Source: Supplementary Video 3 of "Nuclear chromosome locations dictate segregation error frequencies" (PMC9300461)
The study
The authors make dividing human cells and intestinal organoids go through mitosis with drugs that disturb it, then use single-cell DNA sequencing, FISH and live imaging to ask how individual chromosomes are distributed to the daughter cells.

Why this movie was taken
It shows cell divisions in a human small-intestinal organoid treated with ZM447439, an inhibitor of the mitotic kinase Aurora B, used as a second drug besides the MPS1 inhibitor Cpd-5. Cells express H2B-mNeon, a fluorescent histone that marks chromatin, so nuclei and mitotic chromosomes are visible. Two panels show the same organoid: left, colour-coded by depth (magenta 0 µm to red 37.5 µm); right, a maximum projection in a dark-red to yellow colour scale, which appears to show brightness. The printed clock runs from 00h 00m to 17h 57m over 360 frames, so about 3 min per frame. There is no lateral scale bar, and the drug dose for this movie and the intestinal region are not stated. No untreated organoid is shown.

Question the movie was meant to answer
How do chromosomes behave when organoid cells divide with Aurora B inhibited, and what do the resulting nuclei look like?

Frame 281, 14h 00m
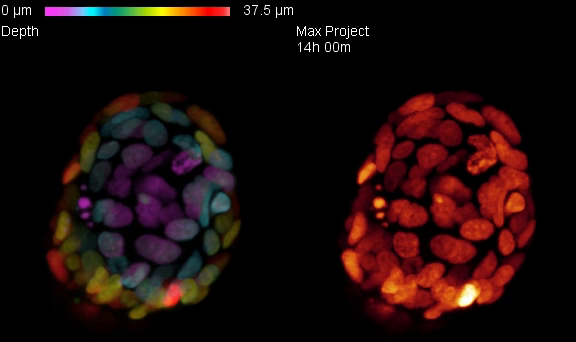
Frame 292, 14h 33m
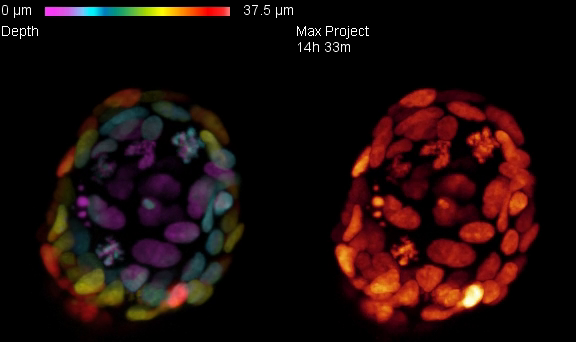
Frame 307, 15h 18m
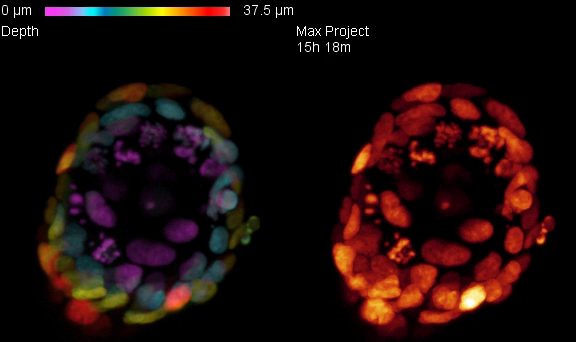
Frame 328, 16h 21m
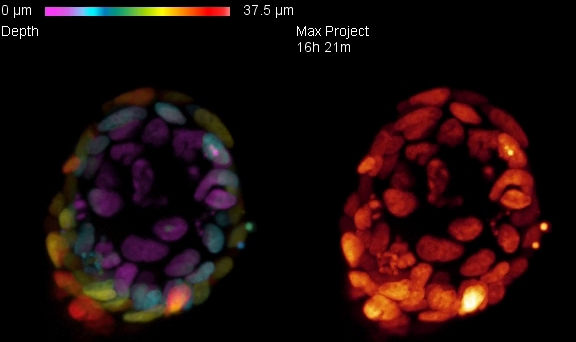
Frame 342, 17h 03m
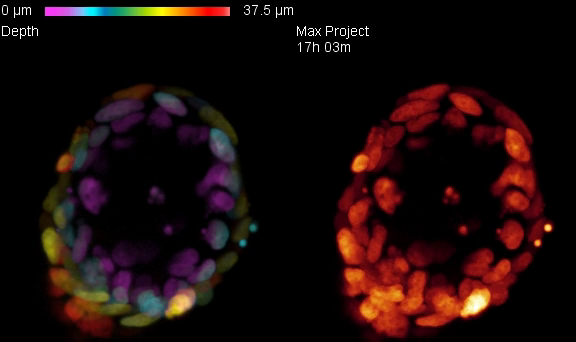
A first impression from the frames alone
A dying nucleus is stretched, torn in two, and part of it exits to the outside of the organoid. Seen: a large nucleus becomes patchy from 14h 48m, stretches at 15h 03m and is in two parts by 15h 06m. Chromatin trails past neighbouring nuclei and lies outside the wall by 15h 12m. Two dense spheres remain outside to the end, while the upper part fragments within the wall. Established: intestinal cells are usually shed apically. Inference: neighbours or a narrow exit pulled the dying cell apart, and at least part left basally. A tear within about 3 min suggests strong local force or a nucleus weakened by apoptosis. Basal escape would matter for the fate of polyploid or aneuploid cells, but this cell's ploidy and polarity are unlabelled.

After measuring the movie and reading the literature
Dying nucleus splits and partly leaves the organoid
In one cell of one human gut organoid treated with an Aurora B inhibitor, a large lobed nucleus that looked apoptotic split within minutes, and part of its chromatin moved between neighbouring nuclei to the outside of the nuclear layer while other parts stayed in the wall.

The missing tests come first. There are no z-slices, no membrane, caspase, actomyosin or basement-membrane labels, no ploidy measure and no untreated organoid. What follows is therefore a description of one cell. Of two deaths that I followed, one shows chromatin clearly leaving the nuclear layer.

A large, lobed nucleus lies inside the right wall from at least frame 262. From 296 its chromatin turns patchy, the constriction between its lobes deepens, and bright peripheral patches form. A tail forms at 302 and the parts are separate at 303. Chromatin then threads between neighbouring nuclei and appears beyond them, first as capped bodies and later as dense spheres that stay to the end. The form is that of apoptosis.

Bright pixels outside the earlier silhouette are zero at 293-301 and rise to 278 by 307. Drift is at most 0.1 pixel per frame and no frames repeat. Since the projection contains every recorded depth, this is the best evidence for exit.

Other measurements are weaker than I first reported. My depth scale omitted part of the colour bar, so only the order of depths is reliable: magenta before, green after. The plane fit to neighbouring nuclei also called part of a mitotic rosette and a wall object 'outside' by a similar amount. The luminal control searched for the deepest patch and so was circular. I withdraw both as support. The earlier death, in which two touching nuclei fragment together at 118-131, is accordingly undetermined and not a repeat.

The first reader's explanation is partly supported. An outward exit is seen. 'Torn in two' is too strong, because the break follows a lobe boundary, gives more than two pieces, and the neighbouring nucleus may add to the upper debris. That neighbours or a narrow gap pulled the nucleus apart is untested; the dying cell's own contractility is sufficient in known cases. Basal is inferred from the cystic shape, and release into matrix cannot be told from basal cytoplasm or engulfment.

The source paper's organoid figures (Fig. 1f, Extended Data Figs 2 and 3) and the passages read do not report this. The nearest paper that I opened, PMC8508646, covers mechanical break-up of apoptotic nuclei; basal extrusion is known from abstracts. What remains new is one filmed case in a human gut organoid in which part of a dying nucleus goes outside and part stays. No link to Aurora B inhibition or polyploidy has been shown.

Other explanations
The first, second and third are rivals about cause and can coexist with the exit; the numbers are judgements.
1. Contraction and blebbing of the dying cell itself throws nuclear pieces outward. For: minutes, margination, many pieces; actomyosin-driven nuclear fragmentation is known. Against: threading between wall nuclei is not predicted by it alone. 0.5 as main force; untested.
2. Neighbours engulf or carry pieces. For: upper spheres overlap a neighbour's nucleus at 322-332, but in a projection overlap is not engulfment. 0.25.
3. Two nuclei of a binucleate cell, or two adjacent cells, separating. For: lobes differ in depth colour before the event. Against: they touch throughout and change together. Binucleate or multilobed 0.5; two cells 0.2.
4. Outside chromatin from another cell or debris. Against: none outside at 293-301 and a continuous trail. 0.04.
5. Drift, focus or projection artefact. Against: checks. 0.02.
6. Outside is apical. Against: cystic wall around a cavity, no marker. 0.05.
7. Mitosis. Against: ends in persistent capped spheres, unlike the nearby rosettes. 0.03.

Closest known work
Only one literature paper was opened. PMC8508646 (opened; review): apoptotic nuclei fragment through caspase cleavage of lamins plus actomyosin contractility, and an apico-basal force in Drosophila leg epithelium is proposed to tear the nucleus. Same: mechanical break-up of an apoptotic nucleus in an epithelium. Left as new: one case in a human gut organoid under an Aurora B inhibitor, with one part seen to pass outside the nuclear layer.
Abstracts only, not opened: PMC6030118 (centrosome defects favour basal extrusion in polarised mammalian epithelia); PMC4337653 (S1P2 loss shifts extrusion basally); PMC13522565 (zebrafish epithelium clears apoptotic cells at its basal surface); PMC6224566 (Src-transformed cells split into apical and basal parts; read refused); PMC7349681 (review: extrusion is apical or basal). PMC8860846: read refused. Basal exit as such is therefore known.

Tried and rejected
Depth in micrometres: withdrawn, calibration dropped part of the colour bar. Plane-fit test of outside versus inside: rejected as stand-alone evidence, because it gave false positives of 7-9 units on a rosette and a wall object. Luminal-body control: rejected as circular. Second death as a repeat of basal exit: not claimed; its offsets of about 6-15 units overlap the method's error, no silhouette count was made there, and the organoid shifts abruptly at 126. Chromatin accounting: unusable in a maximum projection. Late silhouette counts (340 onward): confounded by organoid expansion. Drift, duplicates and refocus as causes: rejected. Birth of the cell before about 262: not traceable, nuclei overlap.

